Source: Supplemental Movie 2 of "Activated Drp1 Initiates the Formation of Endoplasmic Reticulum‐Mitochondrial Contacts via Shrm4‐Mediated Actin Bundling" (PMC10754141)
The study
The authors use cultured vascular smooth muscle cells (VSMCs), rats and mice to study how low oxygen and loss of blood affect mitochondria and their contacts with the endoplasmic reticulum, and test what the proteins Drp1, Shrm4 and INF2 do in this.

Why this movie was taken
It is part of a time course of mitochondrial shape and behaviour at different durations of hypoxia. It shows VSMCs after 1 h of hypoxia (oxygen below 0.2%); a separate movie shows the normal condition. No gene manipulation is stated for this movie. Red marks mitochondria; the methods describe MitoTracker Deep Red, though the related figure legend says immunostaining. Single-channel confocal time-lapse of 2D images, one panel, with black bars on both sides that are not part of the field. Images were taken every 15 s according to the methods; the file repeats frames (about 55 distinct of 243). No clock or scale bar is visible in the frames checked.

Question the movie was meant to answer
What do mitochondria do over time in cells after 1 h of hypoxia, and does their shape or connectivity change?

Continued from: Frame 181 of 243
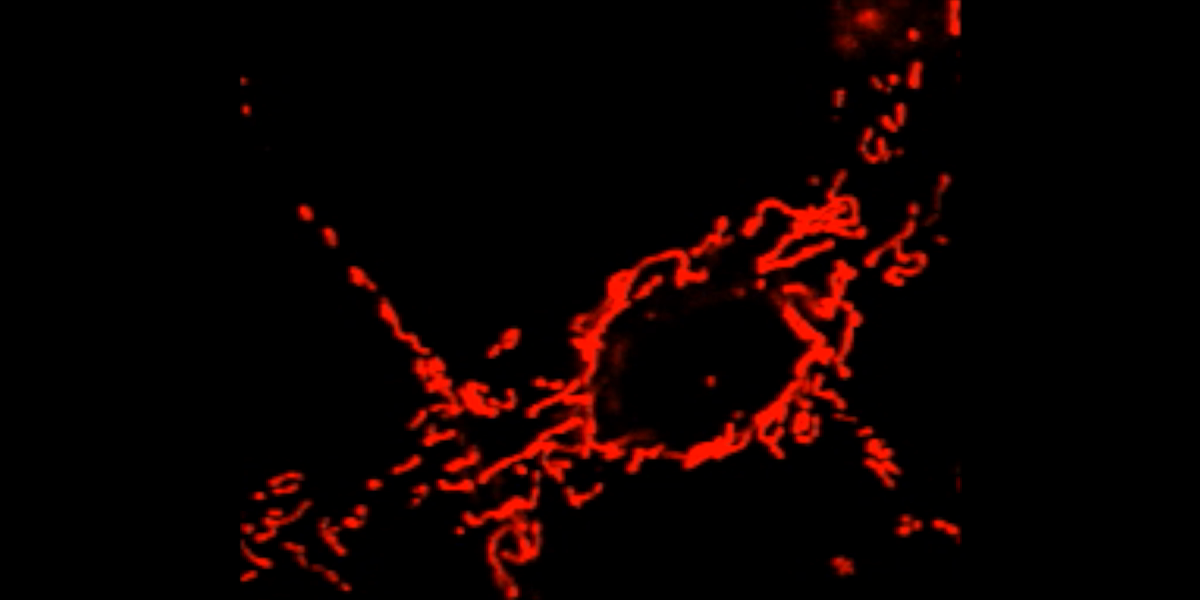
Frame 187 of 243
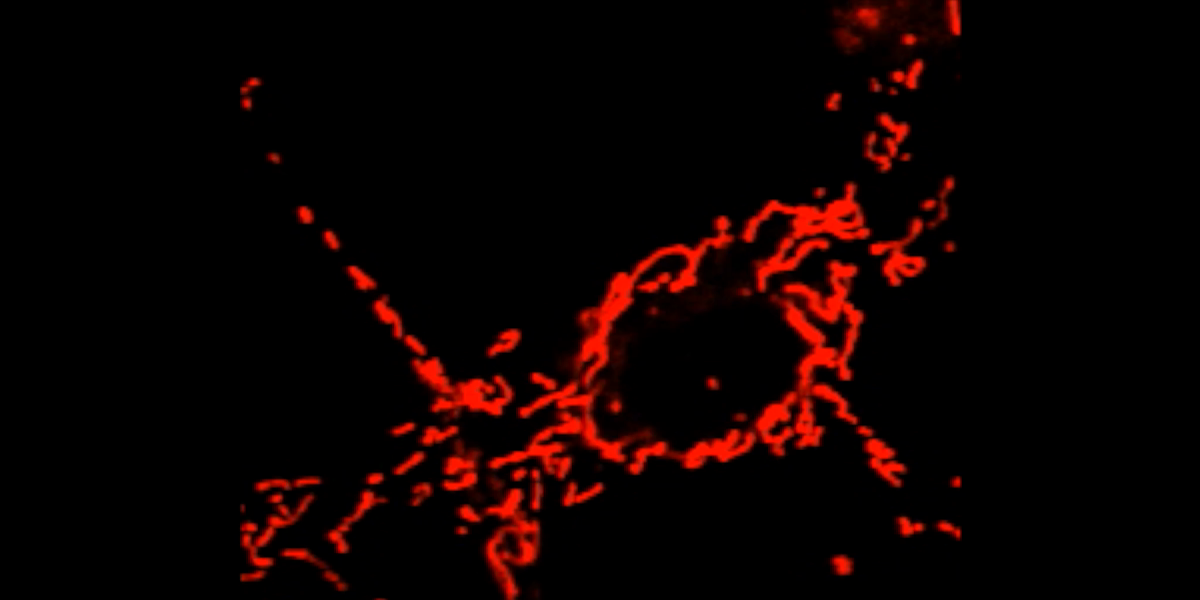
The mitochondria remodel both ways again, and two pieces left open in my last note have moved on. In the long process, the thin tail on the thick rod has come away as a separate short rod. In other cells, a thin tubule pulled from a thicker body and then cut off is a recognised form of fission that involves tension, Drp1 and endoplasmic reticulum wrapping (PMC10998583), and this sequence fits it. The bead-and-tail rod near the process base has instead become a more even rod, so that narrowing did not end in division. The curved piece below the nucleus has straightened and still appears separate from its stump, which modestly supports a real cut.

Elsewhere, the arched tubule on the upper nuclear edge now meets the short strand beyond it, by fusion or contact, and peripheral dots have become a longer tubule. Conversely, a long straight tubule entering the nuclear edge now looks like two offset pieces. The ring at the opposite nuclear edge has given way to an irregular strand, consistent with uncurling. New spots and shifting haze suggest some focus change. Even so, the cell still shows about twice as many separate pieces as at the start, although its stained area is almost the same.

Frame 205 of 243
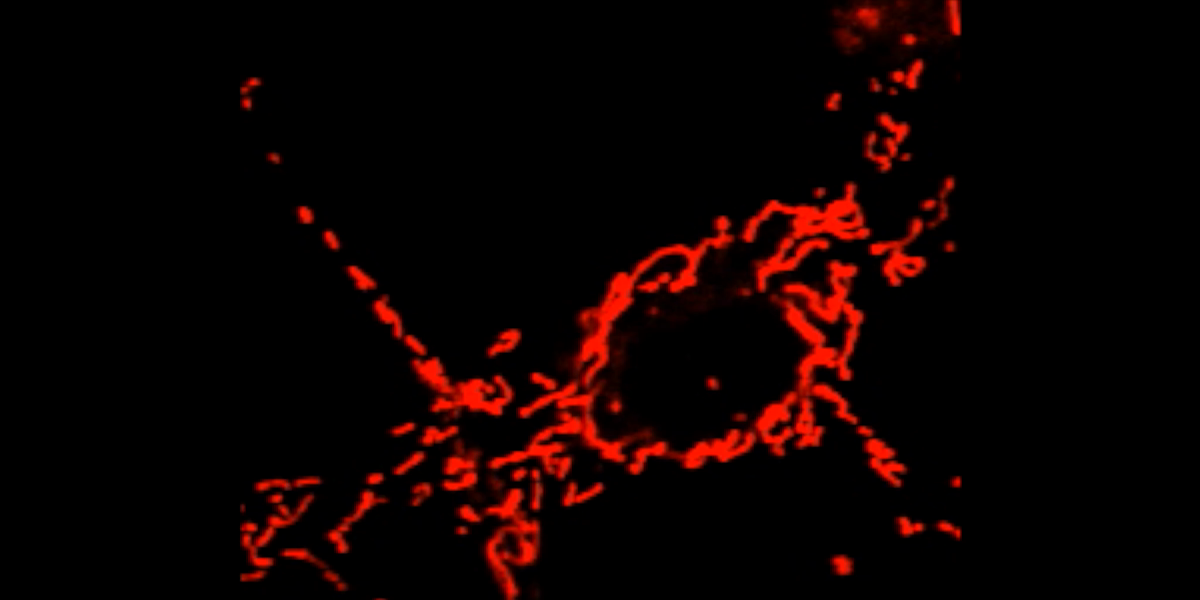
The mitochondria show no biological change over this interval: the short rod newly separated in the upper process, the evened-out rod near its base and the straightened piece below the nucleus all keep their shape and spacing. The lone dot inside the nuclear outline and the faint haze beside it are fixed too, so this is almost certainly the same image held again. It gives no evidence that low oxygen has stalled motors, fission or fusion.

The newest events therefore remain single observations. The separation of the short rod would be better supported as a cut, probably by Drp1, if the two ends later move independently. The join between the arched tubule and the strand beyond it would look more like fusion if they later moved as one, although only exchange of contents would prove it. The state stands as before: tubular around the nucleus, with shorter pieces farther out.

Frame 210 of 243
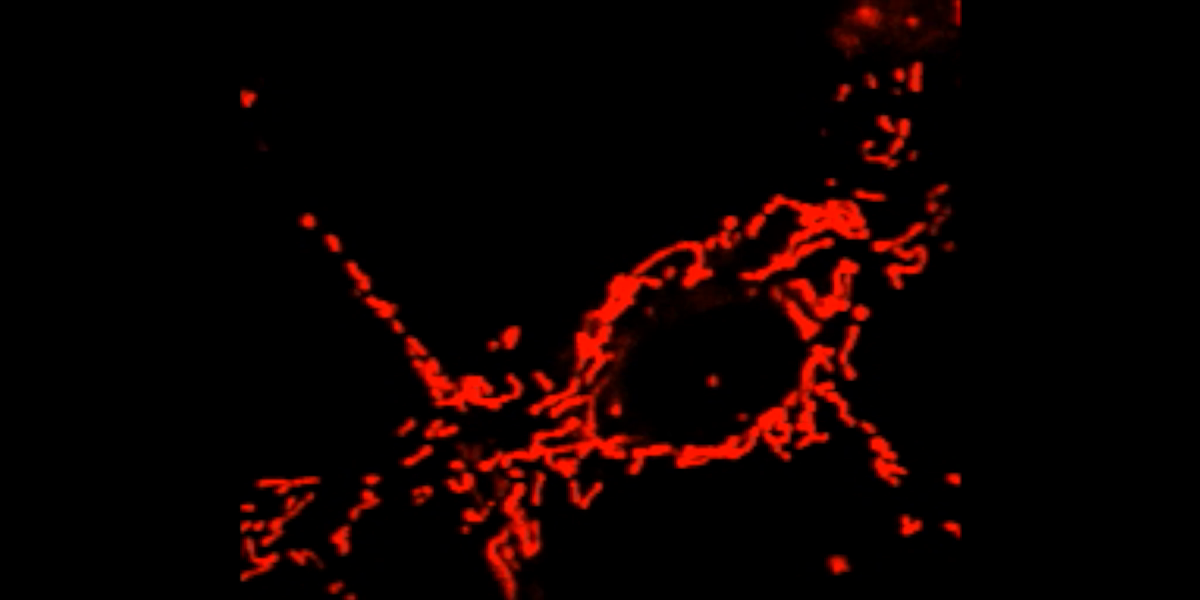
The mitochondria remodel both ways again, with the clearest losses of connection beyond the nucleus. There a long outer strand that ran from the branched tubule is now a shorter rod, with a round body between the two, and the thick rod on the nuclear edge has parted from the mitochondria below it. Cuts, probably by Drp1, would fit, especially where a small piece is left between two ends, though tilting out of focus remains possible. Near the process base, the rod I thought had escaped division is now a shorter piece plus a dot, so it may have divided after all.

The arched tubule has separated from its neighbour in several small pieces, so that join was not a lasting connection. Meanwhile, tubules leading into the lower nuclear edge line up into a longer strand, by fusion or end-to-end contact. The large loop below the nucleus has flattened, and an outer loop has opened into an S, consistent with flexing. The perinuclear network remains tubular.

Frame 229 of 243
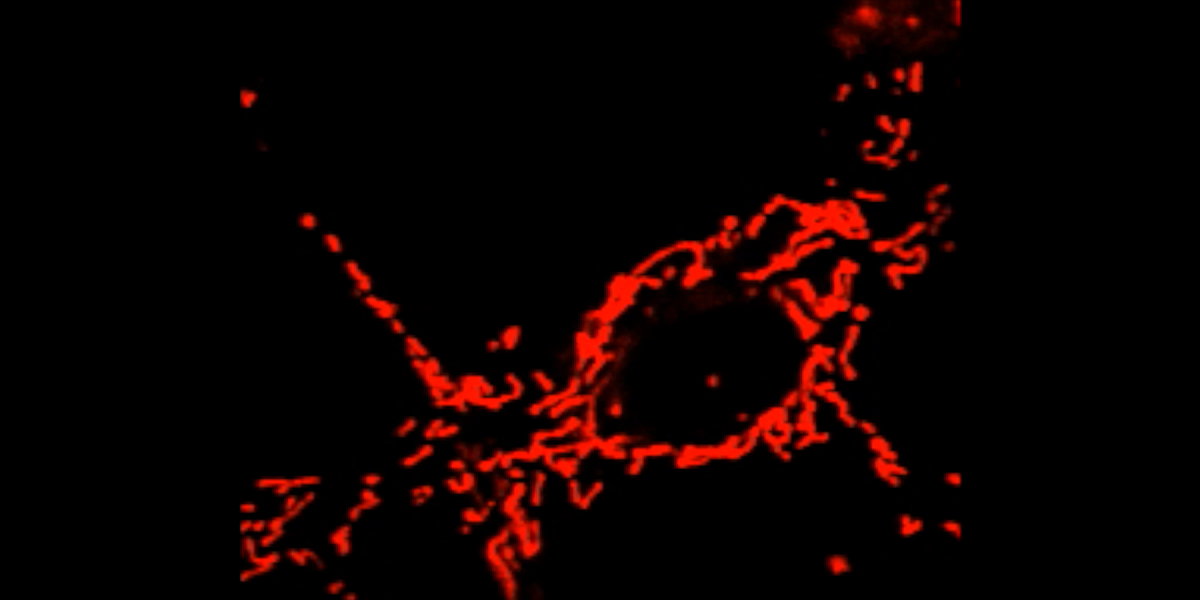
The mitochondria show no biological change over this interval. The shortened outer rod and round body beyond the nucleus, the small pieces beside the arched tubule and the piece-plus-dot near the process base all stay exactly in place. The lone dot inside the nuclear outline and the haze at the nuclear edge are fixed too, so this is almost certainly one image held again, not a halt imposed by low oxygen.

The latest separations, probably Drp1 cuts if real, therefore remain single observations. The rod near the process base shows why that matters: it has narrowed, evened out and then apparently split, so one image cannot tell a passing constriction from a finished division.

Late in the movie, the cell still keeps long perinuclear tubules with shorter mitochondria farther out. Whether that balance differs from normal oxygen needs the separate control movie.

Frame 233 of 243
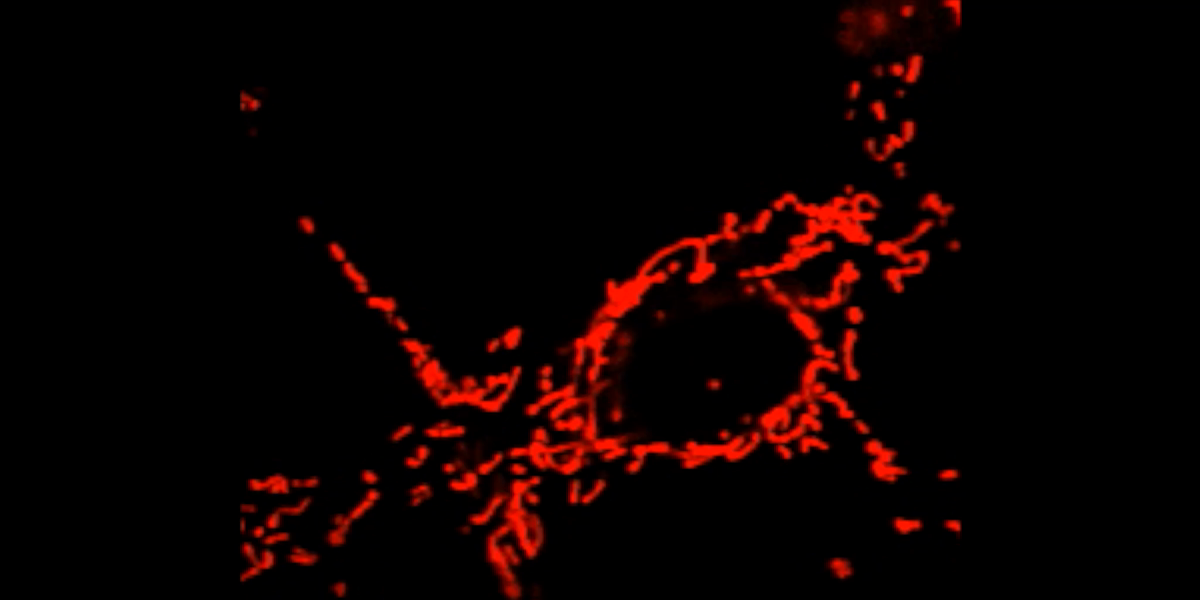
The mitochondria remodel both ways again, and this new image tests several recent separations. Beyond the nucleus, the round body and shortened outer rod remain apart, as do the piece and dot near the process base. Persistence modestly supports real cuts, probably by Drp1, although neither pair has clearly drifted apart.

Other gaps have narrowed or closed. The small pieces beside the arched tubule again form a nearly continuous chain. The thick rod on the nuclear edge has gained a thin extension toward the upper tubules, and a small piece now lies in the gap to the mitochondria below it, which weakens my reading of a cut there. Fusion, end-to-end contact or tubules returning to focus would all fit.

Meanwhile, the V-shaped mitochondrion below the network has become two rods, as a cut at its bend, or loss of the bend from focus, would produce. Close by, the outer end of the long branched tubule has come away as a separate short rod. The perinuclear network stays tubular. The number of separate pieces does not clearly rise in this step but remains well above that at the start.

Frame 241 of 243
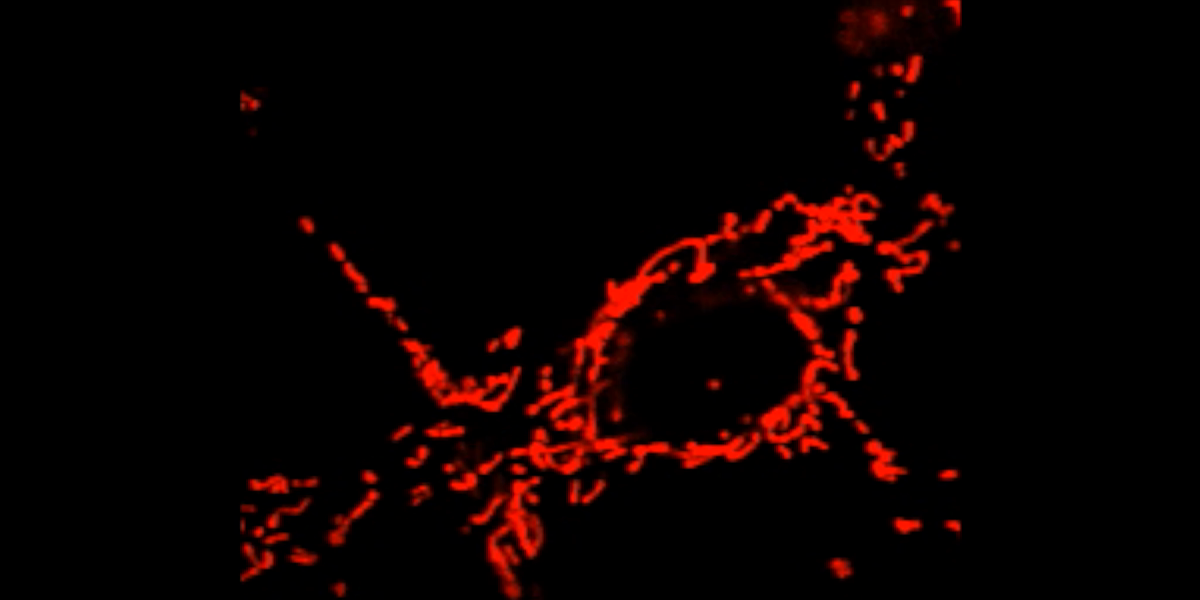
The mitochondria show no biological change over this interval: the two rods below the network, the chain beside the arched tubule, and the round body apart from the shortened outer rod all hold their shape and spacing. This is almost certainly one image held again, so it is no sign that low oxygen has stopped movement, fission or fusion. The latest separations and joins gain no further support.

With the movie almost over, this cell still has a largely tubular perinuclear network after 1 h of hypoxia. Across the new images, its mitochondria curled, uncurled, parted and reconnected, probably through a mix of Drp1 cuts, mitofusin and OPA1 fusion, simple contact and focus changes. Although many single breaks later closed, the balance was not even: the cell's separate pieces rose from about 18 to about 36, mostly in the periphery, while its stained area fell only slightly. My early suggestion of a tilt toward division there is therefore supported. Whether hypoxia caused the tilt can only be judged against the normal-oxygen movie.

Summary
Mitochondria in this vascular smooth muscle cell form a network that fission, fusion and motor-driven movement continually reshape. The file holds only 11 distinct images, so at the stated 15 s it covers about 2.5 min. At frame 1 the network was mostly tubular, with a branched tubule ending in a loop below the nucleus, a near-continuous strand in the long process, and a long tubule beyond the nucleus. By frame 95 the process held separate rods, which persisted to frame 241. The loop below the nucleus opened, closed and, by frame 141, was two rods that stayed apart. Several other apparent breaks rejoined.

Despite these reversals, the cell became more divided. Its separate pieces rose from about 18 to about 36, while its stained area fell only about 5%. Most of the rise was in the periphery. Perinuclear mitochondria remained in elongated, crowded strands. Drp1-driven fission probably contributed, but no protein was imaged.

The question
Partly answered. After 1 h of hypoxia, mitochondria keep moving, bending, parting and reconnecting, and their apparent connectivity falls within minutes. This is partial, uneven fragmentation, not collapse. Modest dimming or blurring would not by itself double the pieces, but thin tubules tilting out of one optical section could still exaggerate it.

In the normal-oxygen movie, one cell changed less: about 11 pieces became 16, with a fifth of its signal lost and one side fading. That difference points toward faster division under hypoxia, but one cell per condition cannot establish it. In other work on these cells, hypoxia raised Drp1 phosphorylation and fission (PMC7490562). Light damage is another candidate, because laser scanning of red mitochondrial dyes can bead mitochondria within seconds in fibroblasts (PMC11853634). Whether oxygen stayed low during imaging is not stated.

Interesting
First, outside the perinuclear zone, pieces rose from about 23 to 39 and the mitochondrial length per piece roughly halved, with no comparably consistent change near the nucleus, where crowding hides breaks. Fission may be locally favoured there, or fusion limited by sparse partners. In the process, one rod drew out a thin tail at frame 164 that was a separate rod by frame 187, resembling tension-driven fission described elsewhere (PMC10998583). I am fairly sure of the pattern, not of its cause. Three-dimensional imaging with endoplasmic reticulum and Drp1 markers, under both oxygen conditions and low light, would test it.

Second, the small loop ending the tubule beyond the nucleus was a ring at frame 1, open at frame 49, ring-like at frame 72, open again at frame 95 and a compact cluster from frame 141. It could have folded, fused with itself or been cut. I am fairly sure of the shape change, not of its cause. Matrix photoactivation would show which parts share contents.

Third, a lone dot remained within the nuclear outline in every image while the surrounding network remodelled. It could be a mitochondrion anchored above or below the nucleus, one in a nuclear fold, or nonspecific staining. I am sure it persists but unsure of its identity. Z-stacks with nuclear-envelope and second mitochondrial markers would resolve this.

